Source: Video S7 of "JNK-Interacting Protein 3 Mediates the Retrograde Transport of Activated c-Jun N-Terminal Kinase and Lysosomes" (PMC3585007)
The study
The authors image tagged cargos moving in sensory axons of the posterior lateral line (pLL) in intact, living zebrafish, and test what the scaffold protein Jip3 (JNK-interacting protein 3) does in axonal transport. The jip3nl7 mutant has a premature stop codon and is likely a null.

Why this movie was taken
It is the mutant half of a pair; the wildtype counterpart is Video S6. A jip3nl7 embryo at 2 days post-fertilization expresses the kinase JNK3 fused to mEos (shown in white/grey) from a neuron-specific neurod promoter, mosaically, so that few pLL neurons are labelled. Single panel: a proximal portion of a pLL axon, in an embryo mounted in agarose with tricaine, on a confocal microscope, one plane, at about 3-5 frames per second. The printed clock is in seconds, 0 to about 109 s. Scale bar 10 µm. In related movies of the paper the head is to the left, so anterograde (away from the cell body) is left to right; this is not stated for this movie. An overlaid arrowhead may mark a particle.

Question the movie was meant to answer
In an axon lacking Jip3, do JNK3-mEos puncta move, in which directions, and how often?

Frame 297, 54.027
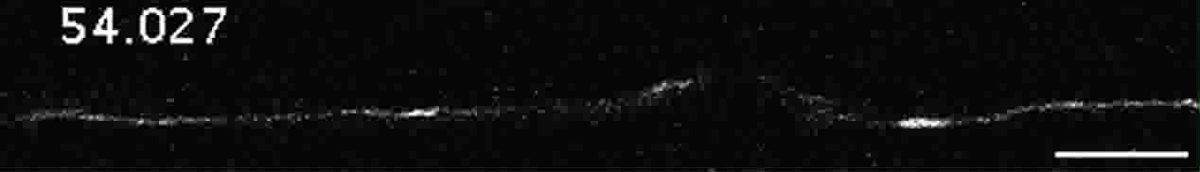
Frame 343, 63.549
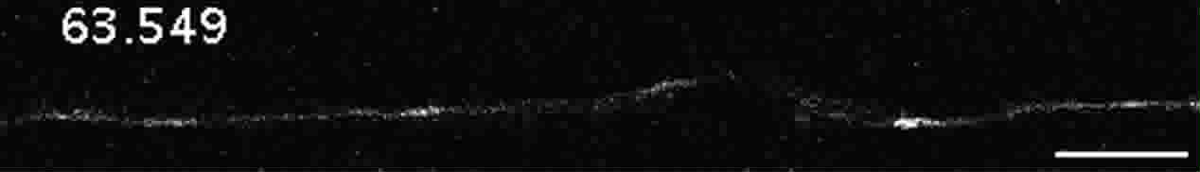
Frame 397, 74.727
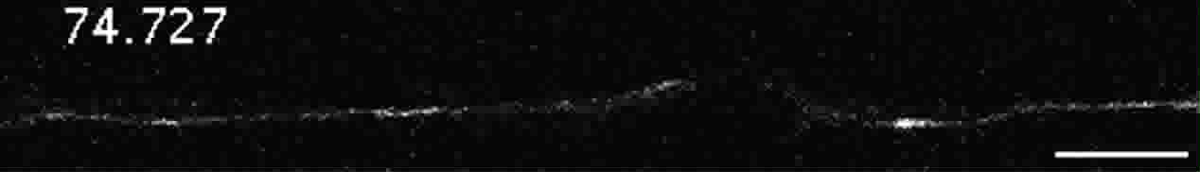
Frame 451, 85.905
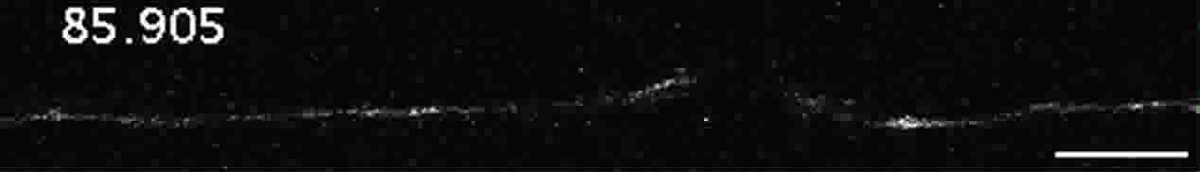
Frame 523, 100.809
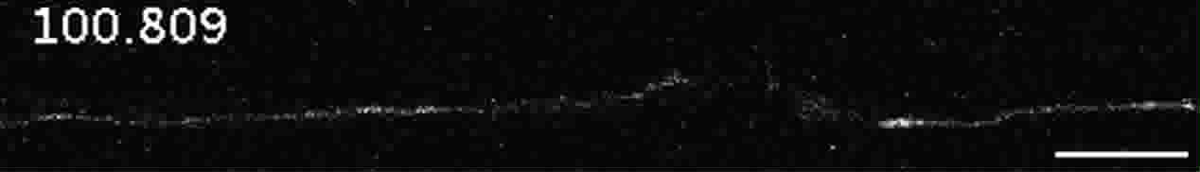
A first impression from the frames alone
A JNK3 punctum makes two nearly identical slow-out, fast-back trips from the same pool. Seen: a lobe extends away from the bend by about 2.5-3 µm at about 0.5 µm/s (64-69 s and 87-94 s), turns at about the same place and returns at about 1 µm/s (by 71.6 and 97.3 s). The dense part of the pool hardly moves meanwhile, so tissue motion and a focus change are unlikely. Inference: two trips with matching length, turning point and speed asymmetry are not what independent random motor switching would most simply give. An elastic membrane tether to the pool could resist outward pulling and help the return. Alternatives are a microtubule end or obstacle at the turning point, or dynein regaining control. Two trips could still match by chance.

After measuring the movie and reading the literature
A wandering JNK3 particle turns back twice
In one axon of a fish lacking Jip3, a particle travelled in from elsewhere and merged with a bright stationary patch, and a particle then left that patch and came back twice over about 2.7 µm, which looks more like ordinary switching of direction than an elastic leash, although the cause was not tested.

What cannot be tested comes first: the movie has no marker for motors, microtubules or membrane, so the cause of the turns is inferred, from one axon.

The two trips are real (2 of 2). After removing an inserted freeze (frames 31-64), the full-rate kymograph shows two V-shaped tracks beside the bright patch, at 64-72 and 88-97 s. Each reaches about 2.7 µm and turns near the same point, x about 70.2-70.5 and 70.6 µm. Outward speeds are 0.52 and 0.58 µm/s, the second falling to 0.20 before the turn; returns average 0.7-0.9. Landmarks do not make matching movements.

The kymograph also changes the story. A particle walks in from about 14 µm away, stays at the patch's outer edge from 46 to 56 s and crosses it by 60 s, and the first trip follows. That this is the particle on both trips is inferred, because it is lost inside the patch.

The tether idea is not supported. Trip 2's outward leg slows as a stretched spring would, but trip 1's does not. Neither return starts fast and then decays: return 1 speeds up, and return 2 probably does, with overlapping ranges. No link is visible in the gap, but one dimmer than 8-15 units would be missed. Tethered endosomes elsewhere stall and jump back (PMC4674899).

Slow-out, faster-back motion occurs in 3 of 3 such turns in this movie, one of them about 10 µm from the patch, so the pool is not needed for it. Against a general rule, a wildtype excursion in Video S6 (0.40 out, 0.38 back) and one in S9 (opposite direction) were about symmetric. No other movie had a matched pair (0 of 4). Reversals without regulators are known for vesicles carrying both motors (PMC10662051).

The shared turning point remains. Chance gives such a match 6-34% of the time depending on the run length assumed. A pause lay at the same spot, so a microtubule end or obstacle is possible, and reversals are slightly enriched at such ends (PMC7873188). Yet a particle had crossed that spot inward.

The source paper plots both trips as small bumps in Figure 5E, without comment in the passages searched; the rest of its 444 s shows no comparably clear trip. I judge this ordinary bidirectional transport, about 65% likely, with a local landmark at 25%. Interest is low.

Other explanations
1. Local landmark (microtubule end, obstacle, edge of a crowded zone) near x 70.5, about 25%. For: one pause (70.1-70.6) and two apexes (about 70.2-70.5 and 70.6) fall in about 0.6 µm, while the pool drifts; reversals are slightly commoner at microtubule ends (PMC7873188). Against: a particle crossed this spot retrogradely at 46-56 s, so some track spans it; the pause may just mark the pool's edge. Needs EB3 or tubulin imaging: cannot be run.
2. Elastic tether to the pool, about 7%. For: trip 2's outward leg slows, 0.55 to 0.21 µm/s (1 of 2 trips). Against: trip 1's does not (0.43, 0.43). Recoil should be fastest at full stretch; return 1 speeds up (0.30, range 0.02-0.62, then 1.10, 0.94-2.0), return 2 probably does but ranges overlap (0.62, 0.56-1.84, then 1.18, 0.56-1.64). 0 of 2 returns show a decelerating recoil. No bright link in the gap: apex minus before -6.7 ± 7.5 and -5.2 ± 3.9, so a link dimmer than about 15 and 8 units would be missed, against about 50-60 for the particle. Light left the gap with the particle, which could mask a faint link. True tethered endosomes stall and recoil in jumps (PMC4674899); this movie is too slow (5 frames/s) to resolve such jumps.
3. Different particles on the two trips: about 15% as an identity question, compatible with the readings above.
4. Tissue motion, focus change or splice, under 2%.

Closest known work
Nearest: PMC10662051 (opened, passages): vesicles carrying dynein and kinesin-3 reverse in vitro without regulators; median motor speeds -1.46 (dynein) and 0.80 (kinesin-3) µm/s. Same: reversals, faster minus-end motor. Differs: in vitro, not JNK3.
PMC7873188 (opened, passages): axonal synaptic vesicles sometimes reverse at microtubule ends (about 5% or less) and less elsewhere (below 2%). Same: location-linked reversal. Differs: other cargo; no repeat trips by one particle in the passages read. Its low reversal rates count mildly against calling repeated reversals routine.
PMC4674899 (opened, passages): tethered axonal endosomes stall and recoil; a pattern this movie does not clearly match.
PMC8748971 (opened, passages): JIP3-knockout neurons have looped microtubules at lysosome-filled swellings; makes a landmark plausible only.
PMC3585007 (source, opened).
What is left as new: one particle pausing once and one or two particles turning twice at one spot, in a single mutant axon, n = 1.

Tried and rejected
Elastic recoil: tested by half-leg speeds and gap brightness; not supported, though trip 2's slowing fits it and a faint link could be missed. Tissue drift, focus or splice: rejected. Mutant-only excursions: not supported, as wildtype S6 has one. A general slow-out, fast-back rule: not supported, as S6 and S9 excursions were about symmetric. My earlier count of S9 as a matching trip was withdrawn: it goes retrograde first. 'Launched from an anchored pool': not shown. Constant reach from the pool: weakened by pool drift. S8 and S5 were only inspected by eye. Background-subtracted tracking biases apexes near the pool, so Gaussian fits were also used.

